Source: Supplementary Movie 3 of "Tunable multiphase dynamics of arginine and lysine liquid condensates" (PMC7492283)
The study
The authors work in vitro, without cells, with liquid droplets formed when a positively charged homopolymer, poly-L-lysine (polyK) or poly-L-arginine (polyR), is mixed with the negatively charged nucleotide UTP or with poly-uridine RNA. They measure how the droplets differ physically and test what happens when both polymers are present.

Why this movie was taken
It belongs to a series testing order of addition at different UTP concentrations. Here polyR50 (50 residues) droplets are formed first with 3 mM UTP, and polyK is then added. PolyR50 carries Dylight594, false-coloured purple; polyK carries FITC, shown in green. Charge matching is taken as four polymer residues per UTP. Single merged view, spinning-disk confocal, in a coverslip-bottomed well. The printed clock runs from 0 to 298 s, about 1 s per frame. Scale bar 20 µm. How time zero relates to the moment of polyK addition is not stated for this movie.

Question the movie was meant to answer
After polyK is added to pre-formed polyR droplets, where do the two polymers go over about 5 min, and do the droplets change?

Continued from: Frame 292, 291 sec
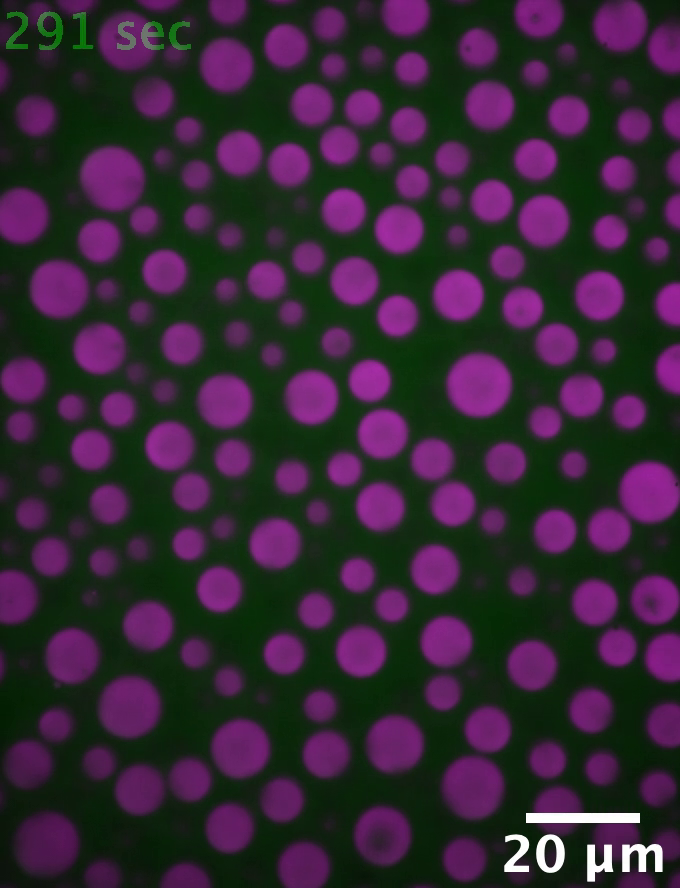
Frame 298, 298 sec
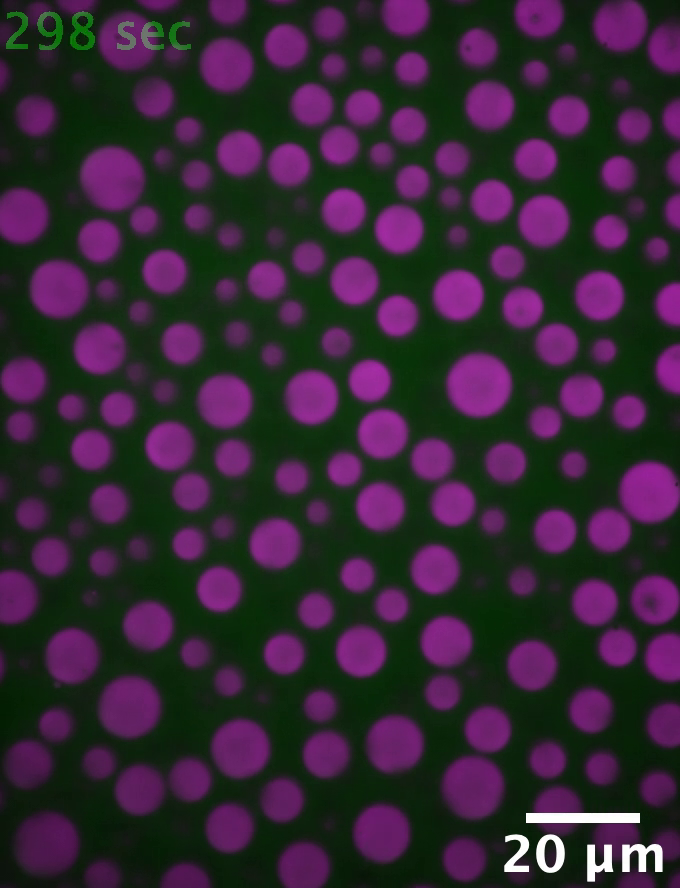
The polyR phase is still fluid enough to expel a large internal pocket within about a second. In the large droplet whose pocket had become round and central, a Dylight594-poor pocket about 3–4 µm wide persists until 295 s, then is gone by 296 s, leaving even fill. Its neighbours stay equally sharp, so a field-wide focus shift is unlikely, and the abrupt loss fits a vacuole bursting through the droplet surface better than slow reabsorption. The thin film of dense liquid probably ruptured above or below the imaged plane, letting surface tension close the cavity, at a speed similar to the earlier fusions. A rapid move of the vacuole out of plane isn't excluded.

Smaller pits, including one in a droplet at the field's edge, persist. Droplet sizes and spacing are unchanged, and FITC-polyK remains in solution with no shell or separate condensate. Over five minutes, then, polyK arrival coincided with brief fusion and lasting internal remodelling, but no visible replacement of polyR.

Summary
PolyR50 and UTP form a liquid coacervate held together by many short-lived bonds between arginine and phosphate. At 0 s Dylight594-polyR fills the droplets evenly. FITC-polyK is first detectable at 14 s, rises steeply at 15–17 s and peaks near 40 s. Between about 18 and 29 s several touching polyR droplets coalesce and round up within seconds, so the phase is fluid. PolyK condenses briefly as FITC rims on small polyR droplets, from about 10 sites at 20 s to about 90 at 22–23 s, and these are gone by 28 s.

Afterwards droplets keep their places. From 31 s polyR-poor pockets, probably vacuoles, widen over one to two minutes; four large ones vanish within a second each (164, 201, 281 and 296 s). Visible sections of small droplets shrink and fade throughout. This begins before polyK arrives, while large sections widen slightly, so a rising focal plane explains much of it. FITC falls by about 60% from its peak, slightly more at the field's centre than its corners, as bleaching under uneven light would do.

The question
The movie answers it largely. PolyR stays in the droplets, and detectable polyK ends mainly in the surrounding solution. PolyK forms no lasting shell or separate condensate; its rims at 20–27 s are transient. This fits polyR keeping most of the limited UTP, but UTP is not imaged. The paper's companion movies agree: at 15 mM UTP polyK makes lasting shells and separate droplets, and when polyR is added to polyK droplets at 3 mM, polyR droplets replace them and polyK moves to the solution.

The droplets do change: early fusion (18–29 s) and internal pockets (31–298 s). Real loss of polyR from smaller droplets is not established. At 4 mM UTP small droplets stay sharp for five minutes with polyK present. From 25 s FITC over large droplets stays near 0.9 of the solution's, so modest polyK entry cannot be separated from out-of-plane light and quenching. Without a buffer-addition control, polyK cannot be named as the cause of these changes.

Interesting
First, polyK condenses on small polyR droplets for only about five seconds. As polyK rises it may pass through a charge ratio that suits its own condensation, and further polyK then dissolves the shell. I am confident of the transient, since Dylight594 shows no focus jump when the rims go, but not of the cause. Adding polyK slowly, or topping up UTP during the rims, would test it.

Second, pockets appear, enlarge and clear, four times within a second. I am fairly confident they are vacuoles that burst at the droplet surface. The two earliest large examples sit in freshly fused droplets, so trapped solution may seed them, and polyK may then shift charge balance so that water and ions separate. One droplet had a pit before polyK arrived. Fast z-stacks with an inert dye that marks the dilute phase, across salt and UTP concentrations, would test this.

Third, droplets that had touched without merging coalesce a few seconds after polyK arrives, here and in the 1.5 mM UTP movie. PolyK may lower a surface-charge barrier, or flow may push them together. The timing is clear; the cause is not. Gentle mixing with buffer, neutral polymer or polyK, together with zeta-potential measurements, could distinguish these.

